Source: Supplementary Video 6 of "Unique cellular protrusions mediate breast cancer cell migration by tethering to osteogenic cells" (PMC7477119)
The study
The authors grow breast cancer cells alone or mixed with bone-forming (osteogenic) cells and film them, to ask whether and how osteogenic cells affect cancer cell movement, and what part the actin-binding protein cofilin plays.

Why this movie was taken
To follow cofilin in living cancer cells in co-culture. MCF-7 human breast cancer cells carry an eGFP::cofilin fusion protein (green), which reports where cofilin is; they are cultured with osteoblasts that carry no label (the paper's osteoblasts are hFOB 1.19, not restated for this movie). Single panel: green fluorescence over a grey transmitted-light image. The printed clock runs from 0 to 1 d 13 h 30 min; about 151 distinct frames suggest roughly 15 min per frame, but the interval is not stated. Scale bar 200 µm; printed field 0.42 x 0.32 mm. The methods name a Nikon microscope for eGFP::cofilin imaging, while the overlay resembles the Incucyte used elsewhere, so the instrument is uncertain.

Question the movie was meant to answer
Where is the cofilin signal in the green cells over time, and how do the shape and position of these cells change relative to the unlabelled cells?

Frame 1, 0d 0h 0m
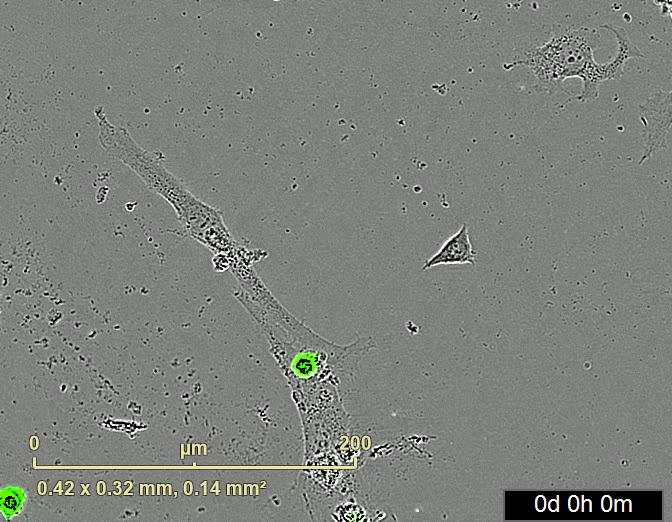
MCF-7 breast cancer cells here share a sparse culture with unlabelled cells, presumably the osteoblasts, and only cells expressing eGFP::cofilin are marked. Cofilin binds older, ADP-rich actin filaments, severs them and speeds their disassembly, recycling subunits for new protrusions. In other cells, phosphorylation at serine 3 switches it off and dephosphorylation restores it. The fusion reports where cofilin is, not whether it is active. The experiment asks whether contact with osteogenic cells, or factors they secrete, alters cofilin's distribution as cancer cells change shape and move.

At the start, the two clearly labelled cells are compact and nearly round. One, about 15–20 µm across, sits on or against a long unlabelled cell; the other lies apart from it, at the field's edge. Neither shows a clear lamellipodium or polarity, so they may be freshly attached, weakly adherent or preparing to divide; one frame cannot decide. Cofilin signal occupies most of the cell body, with no resolvable front enrichment; the dark central marks may come from the transmitted-light overlay rather than cofilin exclusion. The unlabelled cells, by contrast, are stretched or broadly spread, with thin extensions indicating firm adhesion. The small triangular cell nearby lacks signal, so it could be an osteoblast or a non-expressing MCF-7 cell.

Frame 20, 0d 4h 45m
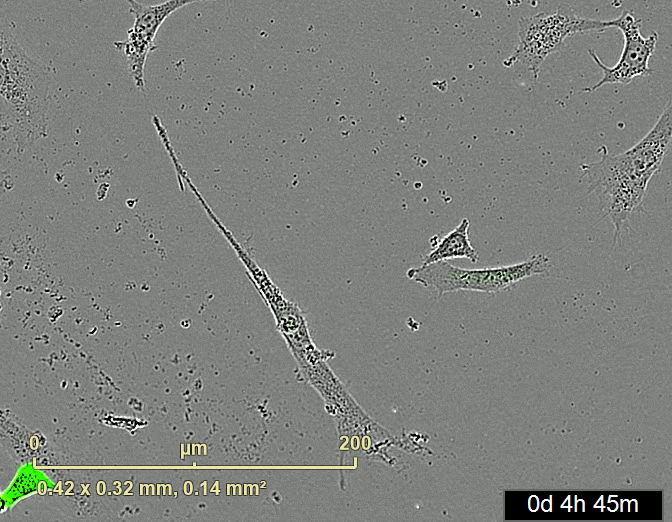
The labelled cell at the field's edge has left its rounded state: it stays compact until about 2.5 h, then flattens into an angular, pointed cell as a granular unlabelled cell comes up beside it. Spreading needs new adhesions and actin remodelling, in which cofilin could recycle filaments. Its signal still fills the body without visible front enrichment, though it may be saturated. The timing is compatible with a contact response, but ordinary delayed attachment would look the same.

The other labelled cell leaves the field by 2 h, still round, after shifting roughly 80 µm in 1.5 h along with its unlabelled partner. It was probably carried rather than crawling. The earlier "long unlabelled cell" was in fact at least two cells, which separated. The remaining one advances away from a thinning tail, suggesting slow rear release.

A migrating cell reaches the nearly stationary triangular cell; its faint signal could be weak cofilin expression or autofluorescence.

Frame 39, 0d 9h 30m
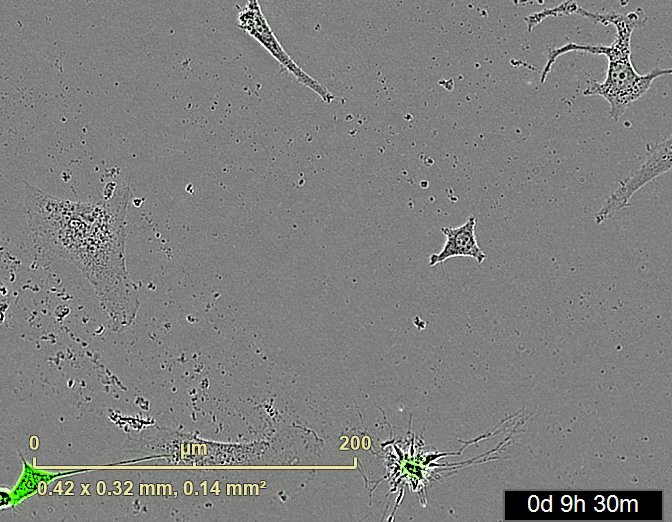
The cofilin-labelled cell stays anchored while its unlabelled neighbour crawls away, and a thin strand now links them. The strand is visible by 7 h and roughly doubles to about 80 µm by 9.5 h, keeping pace with the neighbour. It was probably drawn out from a persistent adhesion, though an actively growing protrusion or nanotube remains possible. Faint signal along parts of it hints that cofilin enters it; the body stays bright without clear front enrichment.

The long unlabelled cell's tail recoils about 140 µm by 5.5 h, so rear release was abrupt, not slow as I suggested. The cell broadens until 8.5 h, then its whole sheet collapses within 15 min, leaving retraction fibres where it had spread and clear bubbles at the field's edge. By 9.25 h a compact, spiky cell sits among those fibres, almost certainly the same cell drawn back along them. Mitotic rounding, detachment or injury could explain the collapse. Its faint central signal, and the loss of the spindle cell's signal as it spreads, suggest that weak signal depends on cell thickness, favouring autofluorescence over true cofilin expression without proving it.

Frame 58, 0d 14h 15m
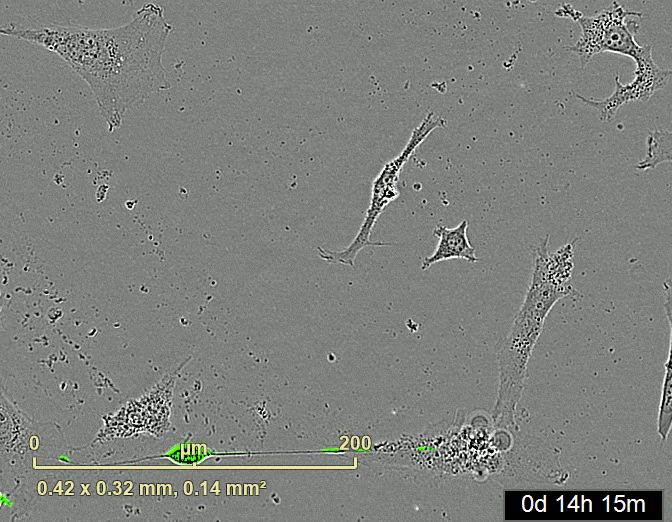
The cofilin-labelled cell gives up its anchor and its body travels along the strand toward the unlabelled neighbour. It narrows by 11 h, becomes a slender lens by 12 h, covers roughly 65 µm between 11 and 12.75 h, then nearly stalls. This burst suggests rear release followed by pulling: tension from the neighbour, the cell's own contraction, or both. Labelled specks lie behind it, one perhaps a torn rear fragment.

Cofilin signal along the strand is now banded. Segments 7–17 µm long shine almost as brightly as the body, with hardly any signal between them. The farthest one lies over the neighbour and travels with it for about 100 µm, so the labelled cell's process probably reaches onto that cell. Bands could mark cofilin-rich actin or merely thicker stretches; activity is not shown.

The neighbour has met the compact cell, whose signal forms a ring, then vanishes by 14 h as large clear blisters appear. Injury or death now seems likelier than mitosis; no division is visible.

A granular unlabelled cell crawls about 125 µm and gathers up a debris clump, perhaps engulfing it. A broad unlabelled cell enters from the opposite edge of the field. The triangular cell remains stationary.

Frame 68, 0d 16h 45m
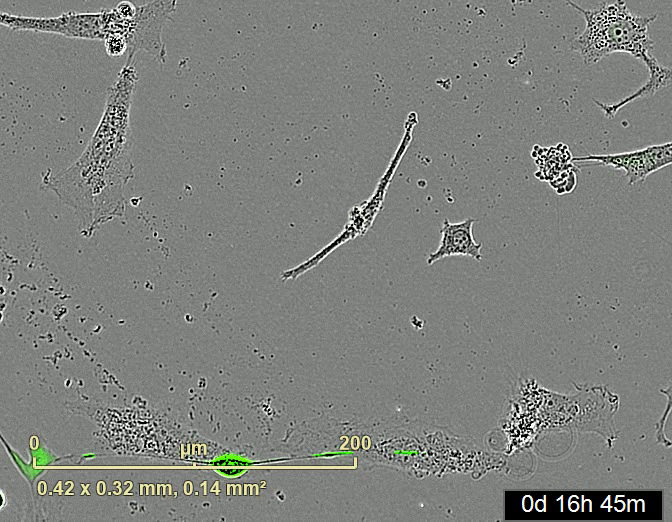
The cofilin-labelled cell is now being displaced as well as drawn along its strand. The granular unlabelled cell beside it spreads until their borders meet or overlap around 15.5–16 h; the labelled body then shifts sideways and has advanced about 25 µm in all, bending the once-straight strand. Direct pushing or traction through a new contact is likely, alongside strand tension. Cofilin still fills the body, and the strand's bands lengthen: the one over the neighbour grows from about 10 to 16 µm, and two on the free strand merge into one of nearly 30 µm.

A second labelled cell enters behind it by 16 h, flatter, dimmer and angular. Some specks I considered left behind near the field's edge may have been its tip.

A migrating unlabelled cell reaches the blistered cell, overlaps it and pulls it off the neighbour's back by 16.25–16.75 h, so the blistered cell is inert cargo.

A weakly fluorescent cell and an unlabelled companion also enter. The companion spreads, then becomes a cluster of blebs by 16.75 h, still tethered by thin fibres; probably apoptosis, though mitotic rounding is not excluded.

The broad unlabelled cell extends its new front by 14.5–15 h, before an incoming cell touches it at about 15.25 h. That contact probably did not trigger its turn, although its body follows only afterwards.

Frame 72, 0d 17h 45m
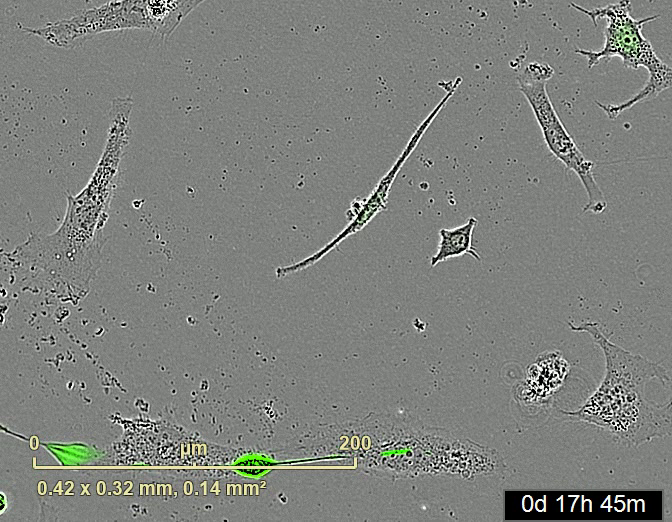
The second cofilin-labelled cell has polarised and begun to crawl. Angular at first, by 17.25 h it has a broad sheet facing the granular unlabelled cell and a thin tail behind, and it gains about 25–30 µm in the hour. Cofilin fills this fan in faint streaks but fades toward the leading edge; the sheet is probably thinner there, so whole-cell signal cannot reveal front activity. Meanwhile the granular cell draws in its facing margin. The gap narrows without clear contact, so attraction, signalling or chance remain possible.

The first labelled cell slides another 13 µm along its strand, while the band over the neighbour reaches about 20 µm. The speck trailing it advances about 30 µm, closing its distance from about 90 to 70 µm, so it is probably part of a retracting tail rather than the torn fragment I proposed.

The cell hauling the blistered one lets go of it by 17.75 h and fans out alone.

I was wrong to favour apoptosis in the blebbing companion: it separates from its partner, respreads by 17.25 h and becomes a spindle nearly 100 µm long. Its blebbing was reversible, probably a transient contraction, with no division seen.

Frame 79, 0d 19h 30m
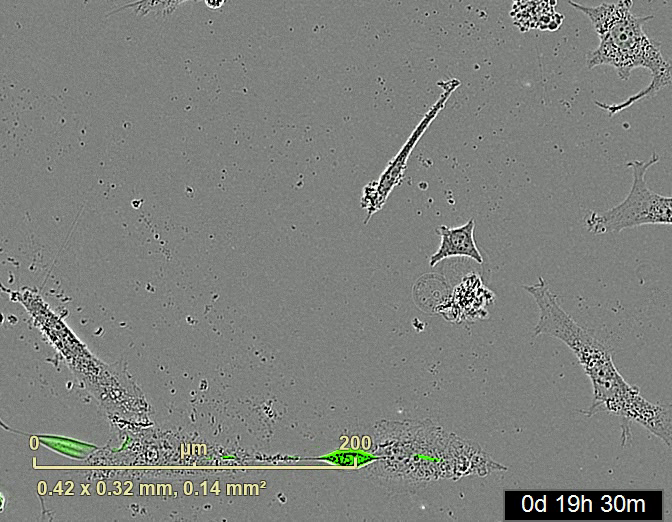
The first cofilin-labelled cell makes a second run along its strand, advancing about 15 µm by 18.5 h, then about 45 µm in the next hour, until it abuts the unlabelled neighbour. The neighbour's far edge barely moves, so a shortening strand or the labelled cell's own contraction explains this better than towing. The strand's free bands disappear as the body moves up, yet the band over the neighbour persists ahead of it, slightly shorter at about 16 µm, as expected if the process still ends on that cell. The trailing speck follows, supporting tail retraction; cofilin still fills the body.

The second labelled cell's fan meets or overlaps the granular cell around 18.25–18.5 h, then collapses, leaving a slim spindle by 19.5 h. This resembles contact inhibition of locomotion, though spontaneous retraction is possible. A labelled streak then appears over the granular cell: a process, left-behind fragment or autofluorescence.

The broad unlabelled cell releases its tail, turns, gathers debris and reaches the granular cell. The upper weakly fluorescent cell dims as it spreads, again favouring a thickness effect. The respread companion leaves view; a blebbing cluster there by 19.25 h is probably the same cell contracting again. The blistered cell jumps about 55 µm within 15 min, implying passive detachment.

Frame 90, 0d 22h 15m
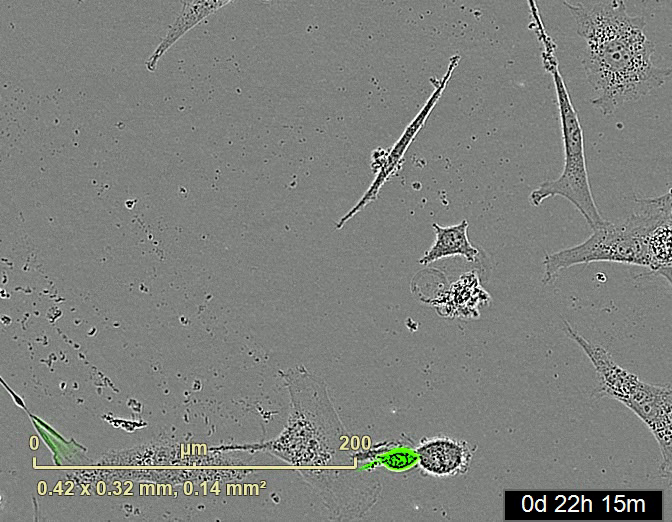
The first cofilin-labelled cell advances about 23 µm onto its unlabelled neighbour by 20.5 h, then pauses. The speck behind it quickens after 21.25 h and by 22.25 h is a short streak at the cell's rear, so this looks like a long tail recoiling into the body. Cofilin signal still fills the cell without clear front enrichment. The separate band lying over the neighbour shrinks from about 16 to 7 µm by 21.25 h and is a faint spot at 21.75 h, so the process there probably shortens or folds as both cells draw in.

The neighbour pulls in its spread margins between 21.25 and 21.75 h, becoming a nearly smooth, 30 µm sphere. Mitotic rounding is likely, since it does not bleb, but contact-driven contraction or detachment remains possible; no division is visible.

The broad unlabelled cell crawls over the granular cell and fans out toward the labelled cell's rear. It leaves a debris clump behind, weakening my engulfment idea.

The second labelled cell withdraws by 21 h, then fans out again toward the granular cell, so any contact inhibition was brief. The blebbing companion respreads again as a long spindle. Two unlabelled cells touch around 21 h and separate by 22.25 h.

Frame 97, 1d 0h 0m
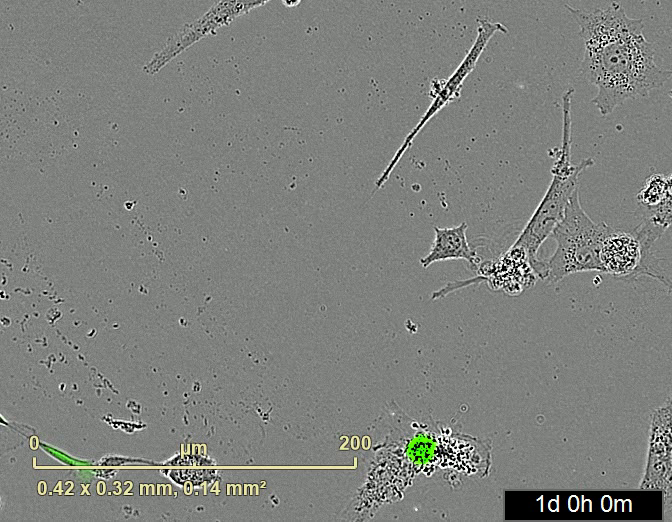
The unlabelled neighbour ends its smooth rounding with a burst of cortical activity: it blebs between 22.5 and 22.75 h, becomes ragged and spiky by 23 h and ends as a rough, granular body. The thin sheet edge beyond it at 24 h may be its own or the broad unlabelled cell's. Mitotic exit would fit the order, but no two daughters are resolvable, and blebbing followed by a ragged remnant fits death or injury at least as well.

The first cofilin-labelled cell draws in its remaining tail as the blebbing begins and rounds to about 18 µm. It then stays compact, moving only about 15 µm; its signal still fills the body. The broad unlabelled cell advances against or beneath it, so three cells now cluster.

The granular cell condenses between 23 and 23.5 h into a body about 30 µm across, leaving a thin process toward the second labelled cell; this may be mitotic rounding. That cell's fan narrows to a spindle touching or overlapping it. Tension could explain the narrowing better than repulsion.

The respread companion, now a long unlabelled cell, retracts its tail and reaches the blistered remnant by 23.5 h. The remnant moves about 35 µm toward it as its process extends beyond, suggesting that traction drags the remnant.

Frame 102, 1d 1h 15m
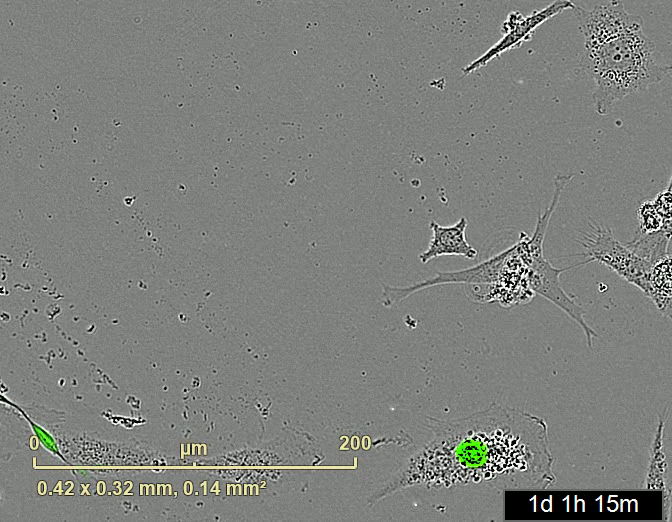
The first cofilin-labelled cell is now probably being carried rather than crawling. It stays round, with cofilin throughout and no visible front, yet moves steadily about 30 µm as the broad unlabelled cell fans a thin lamella ahead of the cluster. The blebbed neighbour travels too, its granules over the same sheet, though some lamella could be its own.

The granular cell probably divides: at 0.25 h after one day a sharp cleft splits its rounded body in two, and by 0.75–1.25 h both halves have respread as separate granular regions, still linked. The second labelled cell fans briefly, then draws back about 15 µm into a lens, as expected if that contact weakens or repels it.

The long unlabelled cell sends out two processes, becoming three-pointed with the blistered remnant on it. The cell beside it withdraws, leaving retraction fibres and carrying its granular ball, which resembles contact inhibition. The remnant barely moves, so traction on it has eased.

The upper spindle retracts its tail about 90 µm, mostly within 30 minutes, and touches the spread cell ahead.

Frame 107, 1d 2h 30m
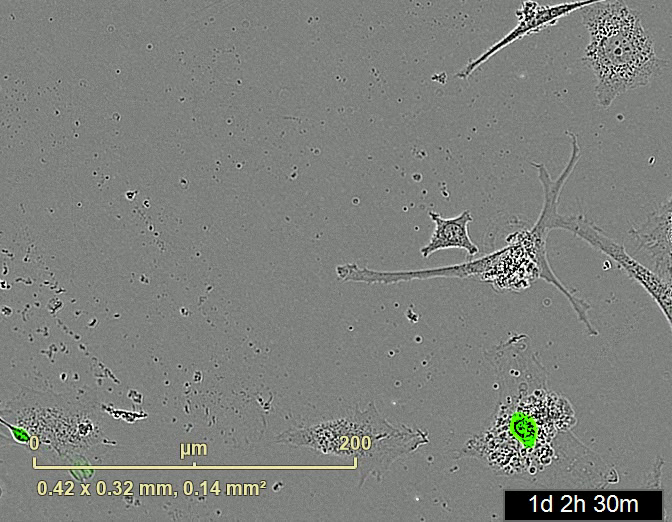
The granular cell has separated into two cells, which makes a division likely. Its two granular regions pull apart from 1.5 h after one day, linked at first by a thin connection, and by 2.5 h a bare gap of roughly 100 µm lies between them. This follows the earlier condensation and respreading, as expected of daughters crawling apart, though a second cell hidden beneath remains possible.

The second cofilin-labelled cell backs off about 15 µm by 2 h, then stalls as the nearer of the two spreads up to it. A faint labelled patch nearby is unexplained.

The first cofilin-labelled cell rides another 35 µm as the broad unlabelled cell withdraws its tail and redirects its ruffling lamella, so cargo and carrier turn together. After 2 h its body elongates and its signal follows the new outline, without clear front enrichment; squeezing between two granular lobes could explain this as well as respreading.

The long unlabelled cell's companion reaches back and contacts it by 2.25 h, so any contact inhibition was temporary.

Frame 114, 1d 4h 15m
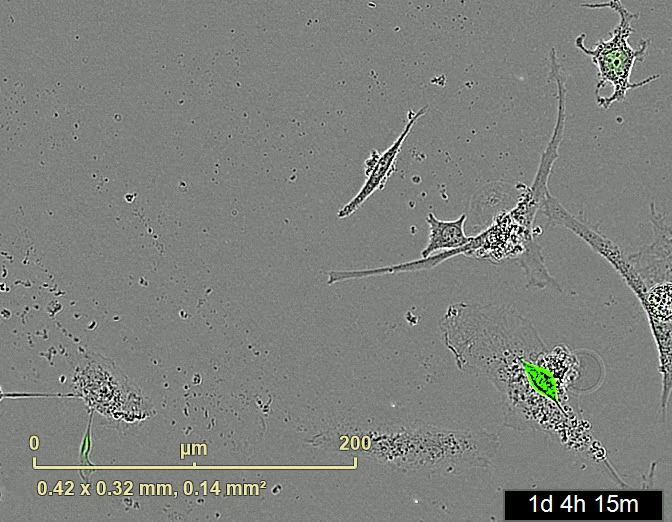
The first cofilin-labelled cell has re-adhered, probably to the cell carrying it: by 3 h after one day it is a 30 µm spindle with two pointed ends, later trailing a thin tail. It lies along the carrier's axis and holds that form, so respreading explains the change better than squeezing. Cofilin fills it without clear front enrichment. It rides about 30 µm while the broad cell fans its lamella ahead and stretches a granular tail behind, then nearly stalls after 4 h.

The blebbed neighbour carries a clear blister, present by 2.75 h and nearly 30 µm wide, which favours injury over the mitotic exit I considered.

The second labelled cell leaves view, and a taut strand joins the granular cell to the field's edge, probably linking the two. The unexplained patch proves to be a faintly labelled spindle reaching the same granular cell.

The upper spread cell contracts into a star and brightens, again a thickness effect. The upper spindle crawls away, loses its long tail by 3.5 h and shortens into a stubby, rough body, then lengthens again by 4.25 h, so its contraction was reversible.

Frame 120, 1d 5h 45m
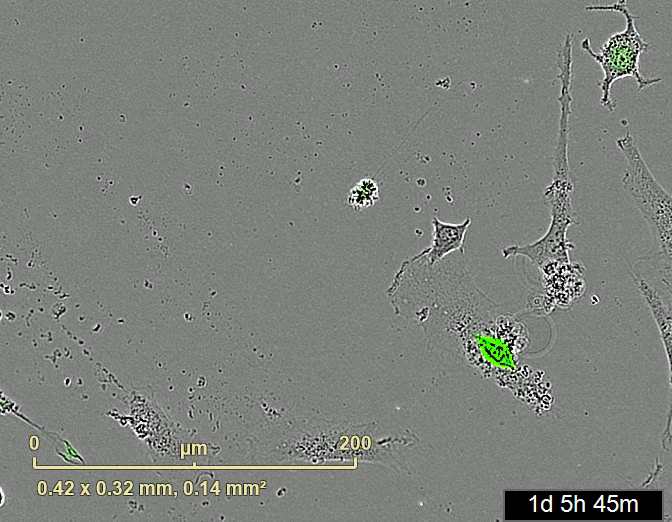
The first cofilin-labelled cell rides again once its carrier renews its front: both stall until 4.75 h after one day, then the broad unlabelled cell fans a lamella toward the triangular cell and touches it by 5.75 h, moving its passenger about 30 µm. The labelled cell has drawn in its thin tail and shortened into a lozenge. Cofilin still fills it without clear front enrichment, so its travel need not reflect its own motility.

The long unlabelled cell releases its side process between 4.5 and 4.75 h, recoiling about 100 µm; the blistered remnant swings with it, as expected of tethered cargo. Its companion withdraws about 65 µm after 5.5 h, breaking contact.

The upper spindle slowly stretches a tail, then collapses within 15 minutes into a blebbing ball on a thin fibre. Having re-extended after its milder contraction around 3.75 h, it may recover again. Weak signal appears as it thickens.

The edge strand leaves the granular cell by 4.5 h but stays joined to the faint spindle, so that spindle may be a process or fragment of the second labelled cell.

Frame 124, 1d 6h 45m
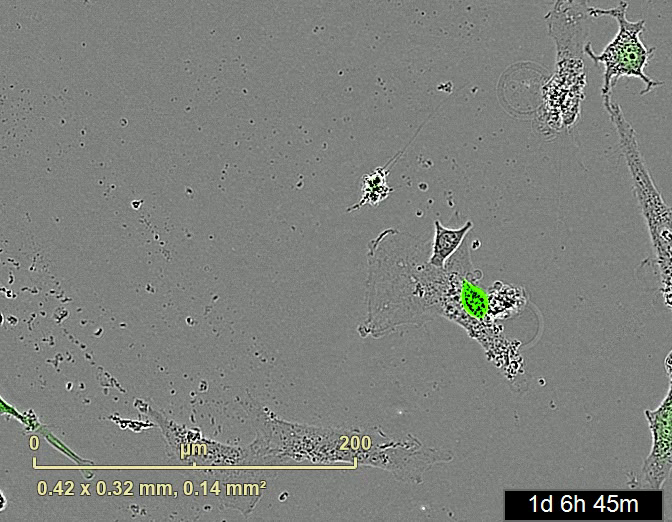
The broad unlabelled cell keeps its front going through contact with the triangular cell: its lamella extends on both sides of that stationary cell and fans widest beside it, while its granular tail draws in about 25 µm. That contact therefore does not halt it. The first cofilin-labelled cell rides about 35 µm, faster in the second half hour, along with the blistered neighbour. It turns as a compact lens, filled with cofilin without clear front enrichment, so carriage still explains its movement best.

The long unlabelled cell withdraws its remaining side process by 6 h after one day and migrates along its long extension, hauling the blistered remnant about 115 µm.

The second labelled cell's body reappears at the field's edge, continuous with the faint spindle, which is therefore very likely its process. The two probable daughters stretch back into contact, so any separation was temporary.

The blebbing ball extends a short process by 6.75 h, possibly beginning another recovery. A spread, weakly fluorescent cell enters; thickness alone may not explain its signal, so weak cofilin expression remains possible.

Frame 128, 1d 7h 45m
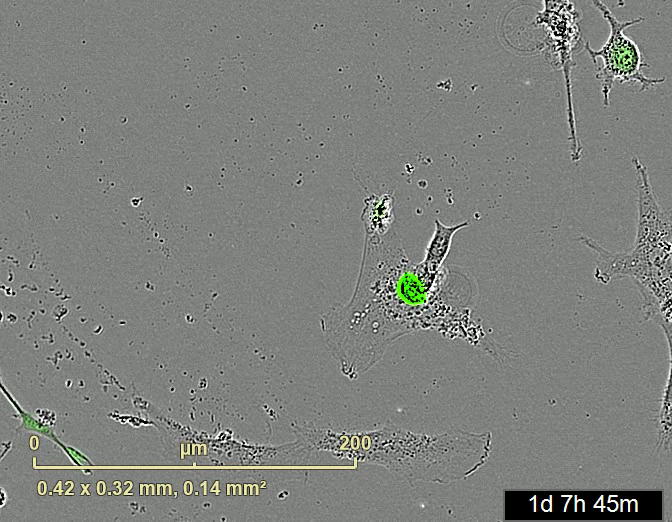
The broad unlabelled cell now pulls on its surroundings as it carries the first cofilin-labelled cell. It extends an arm to the blebbing ball, which stays put until 7.5 h after one day, then shifts about 17 µm toward the carrier as its opposite fibre fades, suggesting traction and tether release. The triangular cell, long stationary, stretches onto the carrier while its outer corners stay anchored. The passenger rides about 40 µm after becoming oval by 7 h; cofilin still fills it without clear front enrichment, so rounding again accompanies passive carriage.

The second labelled cell's body enters along its own process, trailing a thin tail, while the process end swells with signal. Thicker cytoplasm could explain this as well as cofilin accumulation.

The long unlabelled cell's former companion, which had stretched up to the star-shaped cell, withdraws from it by 7 h, then protrudes sideways, resembling contact inhibition. The long unlabelled cell moves away with its blistered remnant, yet its rear process lengthens and briefly fans, so it is not merely a passive tail.

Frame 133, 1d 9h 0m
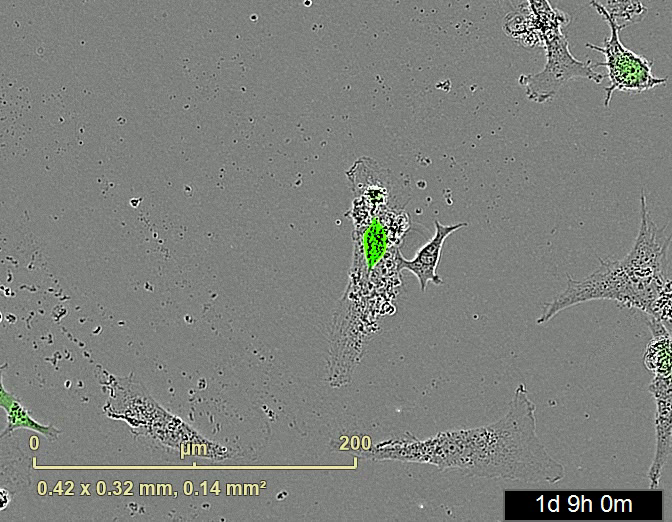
The broad unlabelled cell switches direction, fanning a new front past the blebbing ball while its former front sheet narrows into a tail. Its granular bulk swings into line, carrying the first cofilin-labelled cell about 35 µm. By 8.5 h after one day the passenger is again a two-pointed spindle along the carrier's axis, as expected if it re-adheres to the aligned cell beneath or is stretched by it. Cofilin fills it without clear front enrichment. The ball is drawn toward the carrier until 8.25 h, then moves with it, so it is probably cargo too. The triangular cell recoils to its anchored corners, keeping at most a thin link.

The two probable daughters part again by 8.5 h, one fanning outward. The second labelled cell's process withdraws about 30 µm without touching either, so contact repulsion need not explain this.

The long unlabelled cell's rear process recoils within 15 minutes, then fans again by 8.5 h toward the star-shaped cell, suggesting renewed polarity there. A labelled cell glimpsed at the edge by 8.25 h may be the granular ball there now; rounding, injury or mitosis remain possible.

